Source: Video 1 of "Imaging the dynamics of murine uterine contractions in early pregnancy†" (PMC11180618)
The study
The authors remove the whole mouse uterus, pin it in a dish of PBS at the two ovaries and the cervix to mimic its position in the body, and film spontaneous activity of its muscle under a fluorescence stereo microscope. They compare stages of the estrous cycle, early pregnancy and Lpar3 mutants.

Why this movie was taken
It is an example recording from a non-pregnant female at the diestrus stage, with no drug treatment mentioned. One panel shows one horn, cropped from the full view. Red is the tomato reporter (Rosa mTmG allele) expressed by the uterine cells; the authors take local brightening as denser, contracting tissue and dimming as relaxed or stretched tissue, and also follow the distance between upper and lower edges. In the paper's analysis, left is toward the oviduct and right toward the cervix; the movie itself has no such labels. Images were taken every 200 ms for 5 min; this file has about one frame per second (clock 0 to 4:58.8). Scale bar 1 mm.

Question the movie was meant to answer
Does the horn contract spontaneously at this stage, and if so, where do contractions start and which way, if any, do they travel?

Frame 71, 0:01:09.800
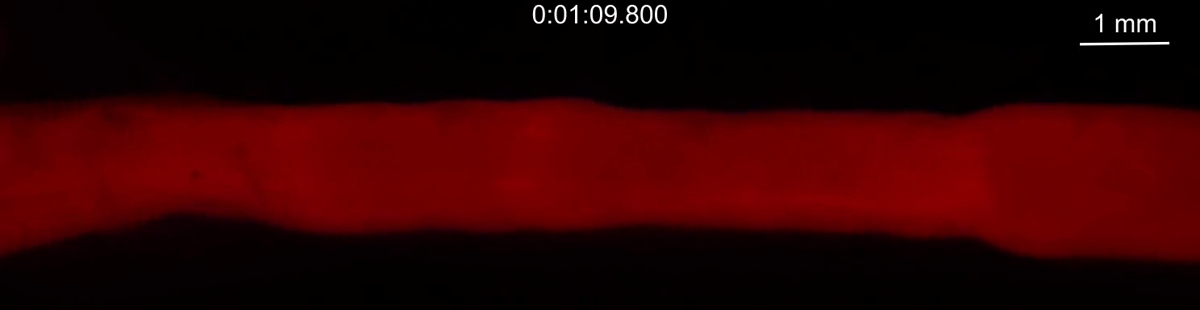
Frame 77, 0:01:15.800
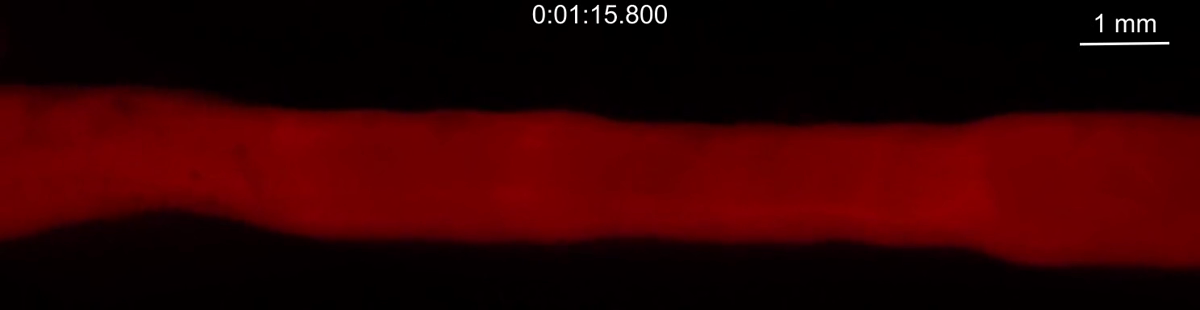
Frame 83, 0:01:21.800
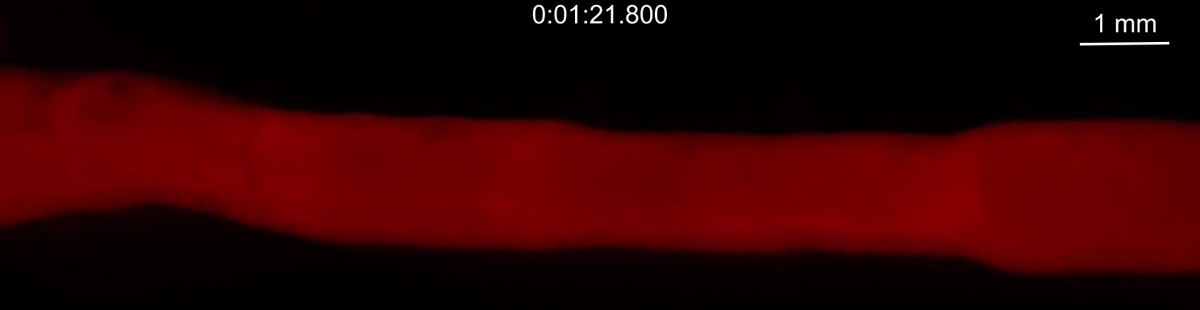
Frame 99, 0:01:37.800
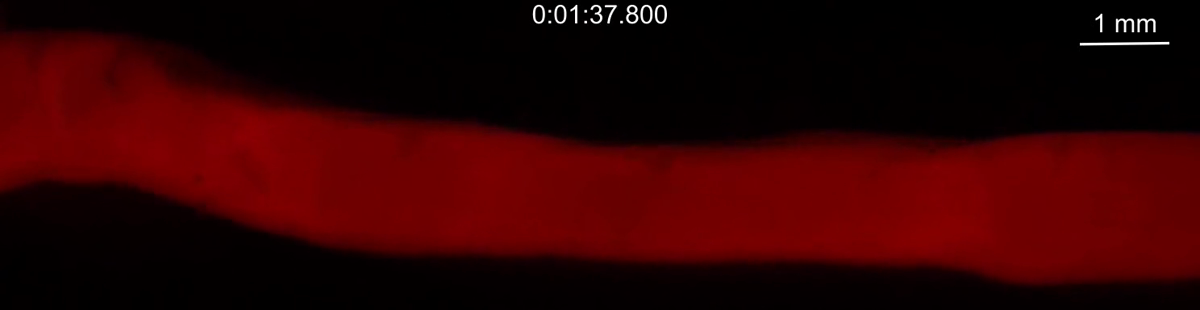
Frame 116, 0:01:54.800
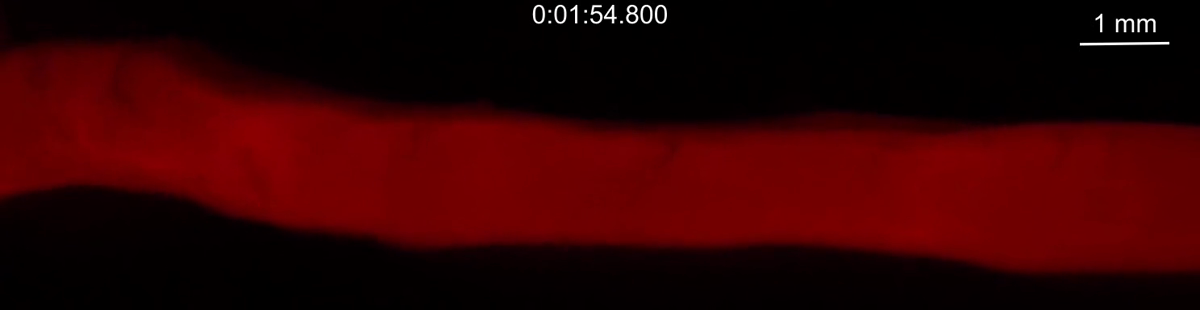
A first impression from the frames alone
Slow local fronts, but the horn seems to switch behaviour at several distant sites almost together. Seen: near 1:07-1:16 the cervical front stalls, the oviductal neck millimetres away stops deepening, and the bend begins. Near 1:45-1:55 the bend starts to release, a new cervix-directed front sets out beside the oviductal neck, and the far cervical collar lets go. Each front creeps at only hundredths of a mm/s, so none could carry such a signal between sites in that time. Inference: a faster signal may switch the state of the whole horn, either electrical spread below the threshold for visible narrowing or a change in longitudinal tension sensed by stretch-sensitive muscle. Slow narrowing fronts would then sit on top of longer-range coordination. Two clusters could be coincidence.

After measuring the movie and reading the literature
One horn part shortens while its neighbour stretches
In one recording of one pinned mouse uterine horn, one part shortened by about a tenth while the next part lengthened by about as much, and most tracked marks reversed direction within some 12 seconds; pulling along the horn is the likeliest reason, and a whole-horn switch of behaviour is not shown.

First, what is missing: no force, calcium or electrical record, no cut or clamped horn, and no second diestrus movie. Any cause is therefore inferred, from one recording of one horn.

A diestrus mouse horn, pinned off screen, carries several slow narrowing fronts. The first reader noticed distant sites changing together twice and proposed a faster signal that switches the whole horn.

Most of the individual events are real. In the first group the collar stops sharpening at frames 62-64, the cervical front stalls at 66-70, the bend starts at 71, neck narrowing reverses at 73-75 and lengthwise motion reverses at 75. In the second a new front leaves at 104, motion reverses at 109, the bend releases at 111-112 and the neck narrows again at 113. Each group spans 10-12 seconds. The far collar does not let go sharply; it fades over some 50 seconds. Diameter change points cluster overall (p=0.006), brightness ones do not (p=0.39), and neither named window stands out (77th and 42nd percentile for diameter). Compression pulses overlap the first collar breaks.

What is shared is lengthwise movement. Of 22 tissue landmarks, 18 reverse direction around the first group and 20 around the second. In the one episode measured, frames 70-108, the oviductal part shortens 9.5% and its neighbour lengthens 9%, while the outer length varies by about 0.7% up to frame 116. Pulling along a pinned tube predicts this and needs no slow front to carry it. That contraction drives it, and which muscle layer does so, is untested.

Several measurements limit this reading. The exchange was already running at frame 57 and changes rate only at 76-87, after the cervical front stalled. Outer length falls 2% by frame 135. A piece nearest the cervix shortens too. The new front starts about five seconds before the second reversal and in the shortening part. So the pull explains shared motion better than it explains fronts stopping or starting. Electrical spread remains possible: rat uterine activity travels at 1.6-5.4 mm/s.

Shared motion appears in one of two independent movies (video 3, estrus; not video 4); clustered switching of fronts in neither. Length exchange was not measured there.

The paper appears to plot this recording in Supplementary Figure 2 and says neighbours of contracting tissue stretch. Figures 1-2 and Supplementary Figures 1, 3 and 4 were not opened. Mechanical coupling is modelled for labour, and sliding tissue is a known mapping problem. What remains new is one measured exchange and a caution that some plotted zigzags may be tissue carried along (inference).

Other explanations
1. Separate local events close together by chance (about 55% for the fronts; compatible with mechanical sway). For: spreads of 10-12 s, named windows unexceptional, brightness p=0.39, collar fades slowly. Against: diameter clustering p=0.006 over the movie.

2. Stretch-triggered muscle response (about 12%). For: the cervical part is stretched about 9%. Against: the new front arises in the shortening part and about 5 s before the reversal; the cervical front stops before the main stretch. Untested: no force or calcium record.

3. Faster electrical spread (about 10%). For: published rat uterine activity at 1.59 and 5.37 mm/s could cross 7.4 mm in seconds. Against: no ordered lag, and the events differ in kind. Untested: no electrical record.

4. Imaging artefact (about 5% for the shared motion; more for the f62-64 collar breaks). Compression pulses recur every 60 frames and overlap those collar breaks. Out-of-plane rotation during bending could alter apparent neck diameter and segment lengths; one camera view cannot exclude it.

5. Movement of the whole horn by something off screen, such as the other horn or a pin (about 20% as a contributor). It could shift all marks, but by itself does not predict shortening of one part with lengthening of the next.

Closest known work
Nearest: PMC11180618 (source, opened). Same recording, plots the shared wiggles and says in words that neighbours of contracting tissue stretch. Left as new: the landmark measurement of one exchange (-9.5% and +9%) and the timing test.

PMC4199482 (opened, passages): model in which regional contraction raises pressure, stretches the wall and recruits other regions. Same: long-range mechanical coupling. Differs: human labour, pressure, synchronous recruitment.

PMC5900429 (opened, passages): review of spatiotemporal mapping; describes 'shunting' and correcting maps by lengthwise displacement. Same measurement problem; differs: mainly gut.

PMC6882407 (opened, passages): pregnant rabbit uterus, strain maps without coordination of patches; suggests muscle drawn from one pole of each fetus to the other. Differs: species, pregnancy, in situ.

PMC10973447 (opened, passages): non-pregnant rat uterus, electrical activity at 1.59 and 5.37 mm/s. Differs: no strain, in vivo.

PMC12949145 and PMC4280886: titles and openings only, not opened.

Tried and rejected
- Raw block change-point test: confounded by the quiet late part; repeated with slow trends removed, frames after f235 excluded and keyframes masked.
- Video 4's significant clustering (f66, 126, 185): attributed to compression pulses about 60 frames apart; not proved.
- Optical-flow strain maps: banded by texture and brightness, replaced by patch tracking. The optical flow recovered an imposed 2 px shift (its printed label wrongly says 1.5 px); the patch tracker itself had no imposed-shift control, only match scores of 0.93-0.98.
- Tracks at x=160, 210 and 610 drift; they stay in the 22-landmark counts but were not used for lengths.
- Image position of the cervical front alone: tissue slides, and the tissue-frame stall is 3-4 s earlier.
- Automatic scale-bar reading failed; the paper's calibration was used.
- My earlier reading that the length exchange explains group 1: narrowed, because its own breakpoints are at f76-87.

